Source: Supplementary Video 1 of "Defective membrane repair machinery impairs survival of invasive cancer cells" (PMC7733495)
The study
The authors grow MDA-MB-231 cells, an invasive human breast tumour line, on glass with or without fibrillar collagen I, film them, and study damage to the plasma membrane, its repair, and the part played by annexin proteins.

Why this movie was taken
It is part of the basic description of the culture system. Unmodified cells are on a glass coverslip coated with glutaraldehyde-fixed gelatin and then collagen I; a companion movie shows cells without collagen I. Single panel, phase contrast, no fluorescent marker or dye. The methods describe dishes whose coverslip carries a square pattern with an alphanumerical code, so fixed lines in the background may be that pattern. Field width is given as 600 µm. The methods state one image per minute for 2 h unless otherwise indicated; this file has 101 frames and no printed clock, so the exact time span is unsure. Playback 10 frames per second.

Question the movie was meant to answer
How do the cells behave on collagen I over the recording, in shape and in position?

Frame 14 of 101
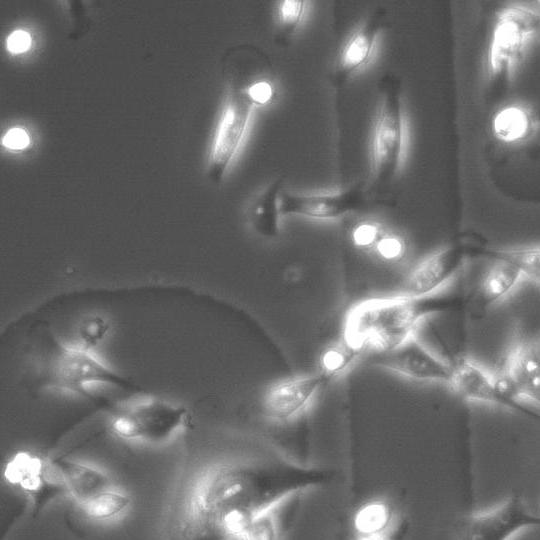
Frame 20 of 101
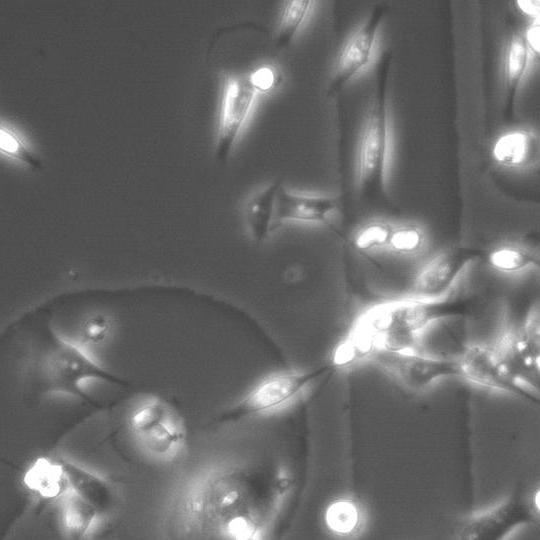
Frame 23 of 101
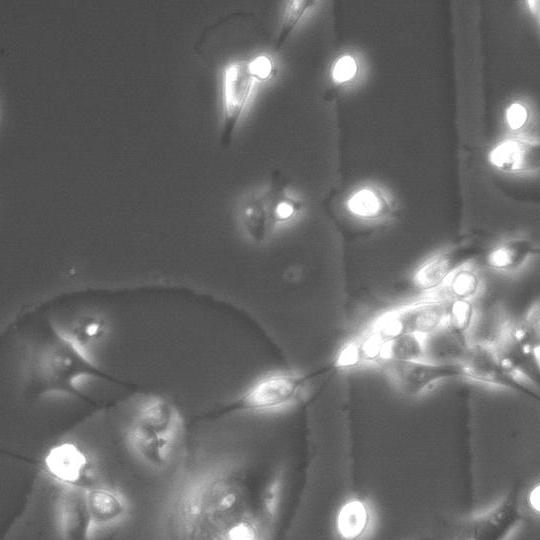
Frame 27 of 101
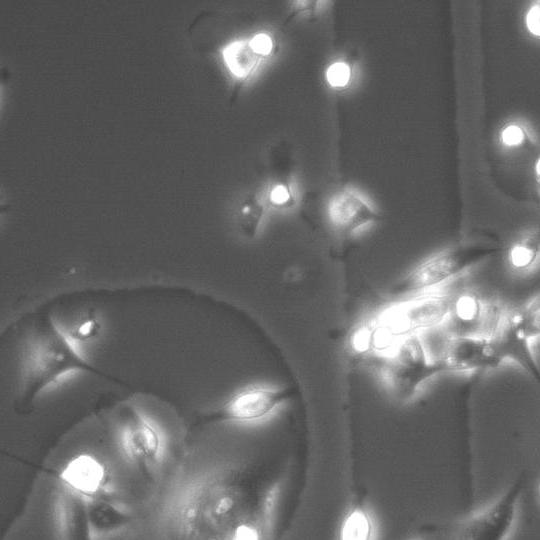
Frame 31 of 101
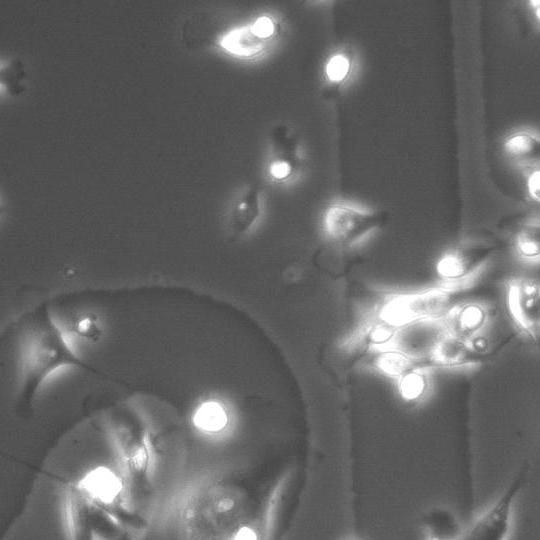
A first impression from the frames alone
Several unconnected cells round up within about three frames, as the unspread daughters also change place. Seen: at frame 20 most upper-half cells are stretched; by frame 23 at least four well-separated ones are spheres or compact. In the same interval the unspread daughters vanish from their site and two similar cells appear at the group edge. The fixed pattern does not shift. Established: single-cell adhesion failure under actomyosin tension is local and should not synchronise cells without contact. Inference: a common cause is possible, such as medium flow, vibration, a temperature or focus interruption, a longer time gap between frames, or a diffusible contractile signal. Chance clustering remains possible because the cells were already loaded. The notes read these as separate releases.

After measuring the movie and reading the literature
Nearby cancer cells shrinking together, possibly by chance
Four of about seven stretched breast-cancer cells in the upper half of one movie let go and shrank within about six minutes, but the releases are staggered, similar ones occur throughout, and whether the cluster exceeds chance is not settled.

MDA-MB-231 cells on fixed collagen repeatedly stretch into spindles, lose an end, shrink into bright compact bodies and spread again. The first reader saw several such releases at frames 20-23 and asked whether one cause acted on all of them. No timestamps, temperature log, neighbouring field or force image exists, so cause cannot be tested directly.

The releases are real: 4 of about 7 stretched upper-half cells. The horizontal spindle is compact by 21, the vertical spindle round at 22, the upper-right and right-edge spindles by 23. The daughter pair leaves its site between 21 and 22 and two similar bodies appear at the group's edge; identity is inferred. The events are staggered over three transitions. Fig. 1a matches frames 1, 21, 41 and 61 to 0, 40, 80 and 120 min, so the spell lasts about 6 min.

A common disturbance is not supported. The fixed pattern stays still, background does not step, and matched bright bodies share no displacement. Sharpness and grey level do drift slowly from about frame 20. A longer gap should raise change everywhere at one transition; instead three rise while the median tile is unchanged.

Whether the cluster exceeds chance is unsettled. These are the most active real transitions. In my unblinded list of 28 releases, the busiest three-transition window holds 4 (P=0.50) and the busiest four-transition window 5 (P=0.27). For the upper half alone P is 0.04-0.14, and with the daughters 0.005-0.02, but that region and that event were picked after seeing the cluster. Small tiles give p=0.0007; cell-sized tiles give 0.16-0.19, and an equal burst lies at 77-80. Neither of the two other movies tested, without collagen or with annexin-deficient cells, showed a burst beyond Poisson, though a permutation test at the lowest threshold was positive in both, and this count also failed to single out the present burst.

The best reading, inferred, is separate releases of loaded cells falling close together, perhaps with local pulling between near neighbours. Each release is of a known kind: adhesion failure with sudden recoil (PMC6414652) and length oscillation of this line on lanes (PMC11062138). The source passages do not mention the coincidence, although two participants are starred and tracked in Fig. 1. Only the coincidence would be new, and it is one burst in one field. Blinded scoring, neighbouring fields and imaged collagen displacement would settle it. I score it low.

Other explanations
1) Local mechanical chain as main cause of part of the burst (about 17%, inferred): the horizontal spindle's right end, the vertical spindle's lower end and the daughters are near one another, and the order 21, 21-22, 22 fits. Against: upper-right and right-edge cells are separate; no fibre or force imaged. 2) Medium flow, vibration or stage (about 3%): no shared displacement among matched bodies and no pattern shift; brief disturbance between frames would be missed. 3) Longer time gap (about 3%): predicts one transition with change raised everywhere; three rise and the median tile ratio stays near 1. Timestamps unavailable; the Fig. 1a times may come from frame index. 4) Temperature or focus interruption (about 4%): no step, but sharpness and grey level drift slowly from about frame 20; temperature untested. 5) Diffusible contractile signal (about 3%): untested; some nearby stretched cells stay put.

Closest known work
Nearest: PMC6414652 (opened, passages): contractile cells, MDA-MB-231 among those screened, stretch deformable fibres; adhesion failure gives sudden recoil and translocation. Same: abrupt single-cell release. Differs: soft synthetic fibre matrices; here collagen is fixed on glass. PMC11062138 (opened, passages): review of 1D migration, MDA-MB-231 oscillations of 10-60 min and stick-slip adhesion. Same: repeated stretch and retraction. Differs: single cells on fibronectin lanes. PMC10797481 and PMC6478854 (not opened, abstracts): force transmission through fibrous matrix; leads only. Left as new: only the coincidence of 4 releases in one field, which is not established as more than chance.

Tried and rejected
Grid-line and arc shift fits hit their search limits because cells crossed the strips; replaced by masked registration. The speck trace locked onto a nearby cell. First tile test was spoiled by black frame 101; rerun without it. Automated peak counting finds known events (5->6 at x310,y116; 75->76 at x293,y147) but also counts ongoing motion, about 7 peaks per transition at the middle threshold, so it dilutes bursts; at the highest threshold the window starting at transition 20 ranks first (23; Poisson p=0.30, permutation p=0.19). The 28-event list is unblinded and good to about one frame.

